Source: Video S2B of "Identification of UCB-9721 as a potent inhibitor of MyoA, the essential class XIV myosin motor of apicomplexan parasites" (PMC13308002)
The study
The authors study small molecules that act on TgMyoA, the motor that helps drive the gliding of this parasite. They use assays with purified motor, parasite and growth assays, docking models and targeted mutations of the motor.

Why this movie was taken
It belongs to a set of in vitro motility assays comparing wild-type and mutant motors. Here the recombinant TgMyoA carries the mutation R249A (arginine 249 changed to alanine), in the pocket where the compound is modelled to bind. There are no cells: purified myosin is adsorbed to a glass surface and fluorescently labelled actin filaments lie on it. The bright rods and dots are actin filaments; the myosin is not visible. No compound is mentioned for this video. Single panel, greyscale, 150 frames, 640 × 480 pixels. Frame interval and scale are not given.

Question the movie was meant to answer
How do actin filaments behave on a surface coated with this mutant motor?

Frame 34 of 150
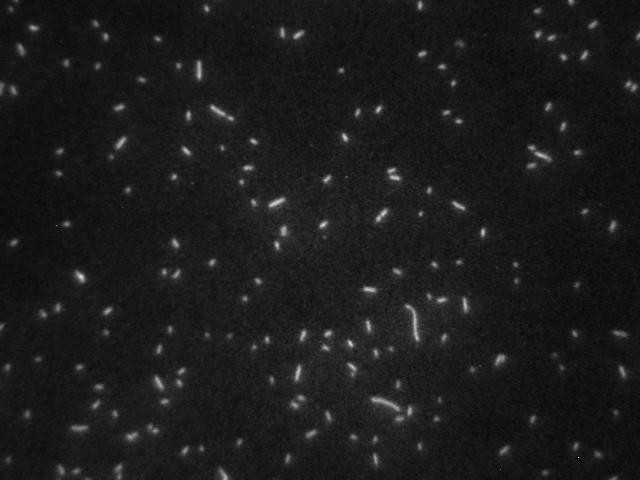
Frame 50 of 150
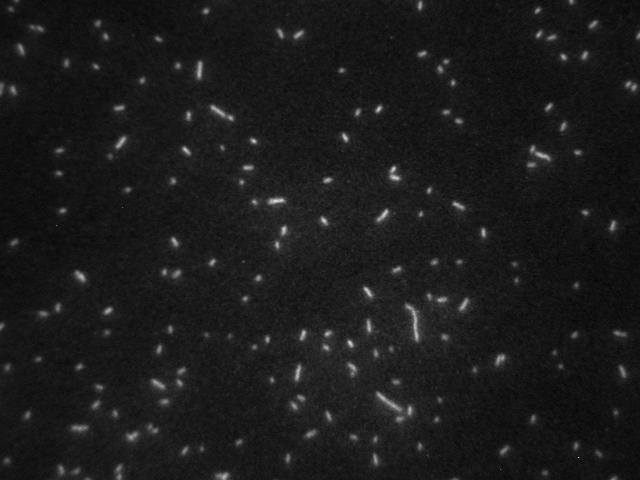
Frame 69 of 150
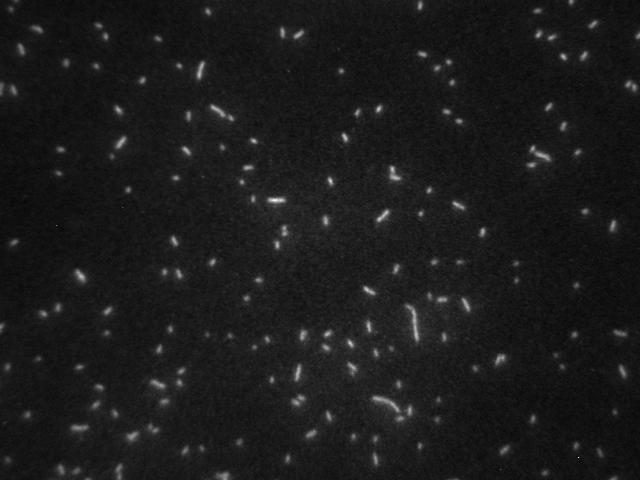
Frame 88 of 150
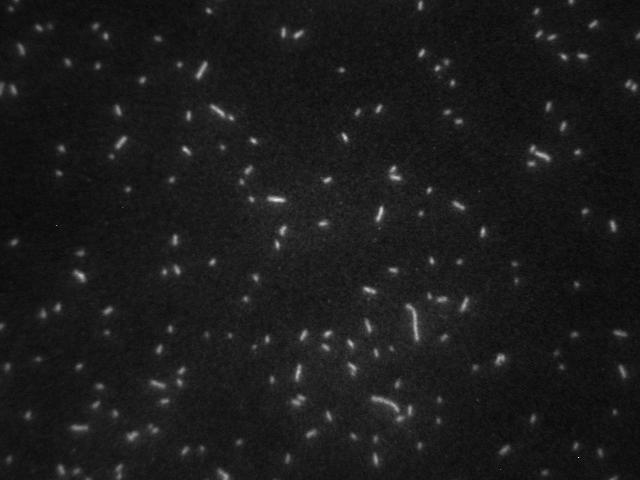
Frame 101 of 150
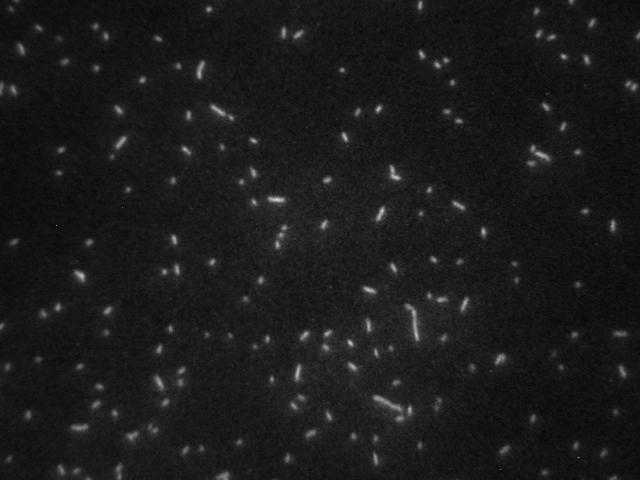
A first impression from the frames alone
A rod loses its fixed angle, swivels, then returns to the same angle and locks. In the sampled frames this rod keeps one steep angle (frames 1-22), then tilts and swings through a range of flatter angles about almost the same centre (26-77). By frame 81 it is back near its starting steep angle and stays there to frame 150. Free rotation on one pivot has no reason to favour the old angle for so long. A plausible reading is two attachment sites: the second let go, the rod swivelled on the first, and the same second site caught it again. If so, the movie contains on and off times for a single actin-surface contact, and the tethers are reversible and not simply permanent glue. The notes describe swivelling but not this return.

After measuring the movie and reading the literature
An actin rod swivels, then revisits two angles
On a surface coated with a disabled parasite motor, one actin rod held near one end broke free elsewhere, swivelled for about 55 frames, and then settled in turn at two fixed angles, which suggests contacts that come and go but does not prove that the same contact caught it again.

Without a working motor, actin should neither slide nor leave. The question is whether its contacts with the surface are permanent or come and go.

What went against the reading comes first. Returns to an earlier angle are not significantly above chance in any movie where they could be tested: 10 of 36 here (simulated 18%, p = 0.075), 24 of 111 in the movie assigned to inhibited wild type (21%, p = 0.40) and 4 of 16 in the one assigned to E275A (18.5%, p = 0.20). No motor-free surface, ATP series or myosin label exists to identify the contacts.

The first reader saw one rod lose a fixed angle, swing, and come back to the same angle for good. Tracking confirms the locked, mobile, locked sequence in that one rod and corrects the rest. It holds 64.6 deg, becomes unstable, swings between 26 and 60 deg in frames 23-78, and then locks at 71.4 deg, a different angle. It falls to about 65 deg at frame 99, the old angle, and returns to 72.2 deg at frame 120. The pivot lies at or near the lower tip, not at the centre. Fixed rods do not turn with it, neighbours do not step with it, no frame is repeated and its length is steady.

The simplest account is one lasting contact near the tip and others that bind and release. A walk built from the rod's own steps gives 0.006 for its pattern of repeats, but the rod was chosen because it looked like this. In this movie 7 of 12 testable rods return at least once to within 3 deg; since the events as a whole are near chance level, that count does not show that the same site catches the rod again. I put same-site recapture at 40%.

Swivelling itself is common and not peculiar to this mutant: 26 of 46 in-place filaments here, 45 of 57 in the inhibitor movie and 4 of 12 in the E275A movie swing over 20 deg, while 0 of 356 and 0 of 67 elongated filaments stay in place in the two movies assigned to uninhibited wild type. This fits weakly held actin wherever sliding is impaired. That the holders are myosin heads is inference.

The paper reports R249A as inactive with similar actin binding, does not plot it in the figures opened, and scores only directed motion over 5 um. The nearest paper opened, PMC5524339, shows a non-motile myosin holding actin intermittently. What is left is one angle trace: a real, mis-described new case of a known kind.

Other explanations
1. Chance re-locking at new sites within a confined range. FOR: the first re-lock misses the old angle by 6.8 deg, and a re-lock within 7.5 deg happens in 31% of simulated walks; returns are at chance level in media-3 and media-6 and only p = 0.075 here. AGAINST: two levels each revisited in this rod, P = 0.006, post hoc. About 40%, against the same-site reading.
2. Non-specific sticking to glass, neutravidin or BSA. FOR: the laboratory's earlier protocol, which this paper cites, uses a neutravidin/BSA surface; no bare-surface control. AGAINST: 0 of 423 elongated filaments stay in place in the two uninhibited movies, though an active motor could pull such contacts off. About 30%, for the nature of the tether only.
3. One tether with a preferred angle (torsional spring). FOR: return to a rest angle. AGAINST: two separate narrow levels with abrupt switches. About 10%.
4. Drift, field rotation, focus or tracking error. AGAINST: checks. Under 2%.

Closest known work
Nearest opened: PMC5524339 (opened at keyword passages). A non-motile Dictyostelium G680V myosin mixed with active HMM makes actin move intermittently. Same: a non-motile myosin reversibly holds actin. Differs: read out as sliding and pauses, not as angle states of a rod on a surface with no sliding. Left as new: the angle trace of one rod on R249A TgMyoA.
PMC10185354 (opened at keyword passages): same laboratory's TgMyoA motility assay, 10 frames/s, neutravidin surface, single-headed motor with about 1% duty ratio. No swivelling analysis in the passages read.
PMC13308002 (source, opened): same movie; reports only loss of sliding.
PMC6494787 (opened, no keyword match; abstract): ways to remove ATP-insensitive "dead" heads from the assay. Same topic of dead heads; no angle data seen.
PMC4685436 (abstract only): Brownian motion of quantum dots on myosin Va bound to actin. Differs: tethered particle, not a swivelling filament.
That a filament swivels on one surface motor and is fixed by two is established knowledge; I found no open paper to cite for it.

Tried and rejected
- First pass tracked the wrong rod, (397,271); discarded.
- First population run failed and gave 0 tracks; rerun in a check.
- A loose return test, 54 of 122 within 3 deg against 33 expected, was dropped: the null left out locked angles and the returns are not independent. The stricter test gave 10 of 35, p = 0.06, and on rerun 10 of 36, p = 0.075.
- The same strict test in media-3 and media-6 found no excess. This went against angle memory as a general property and lowered the same-site probability.
- 40 simulations per rod in a check, so p values are coarse (steps of 0.025).
- Drift, rotation, neighbour coupling and out-of-plane tilt: rejected.
- Pixel size is not given; a rough value from wild-type speed was not used.

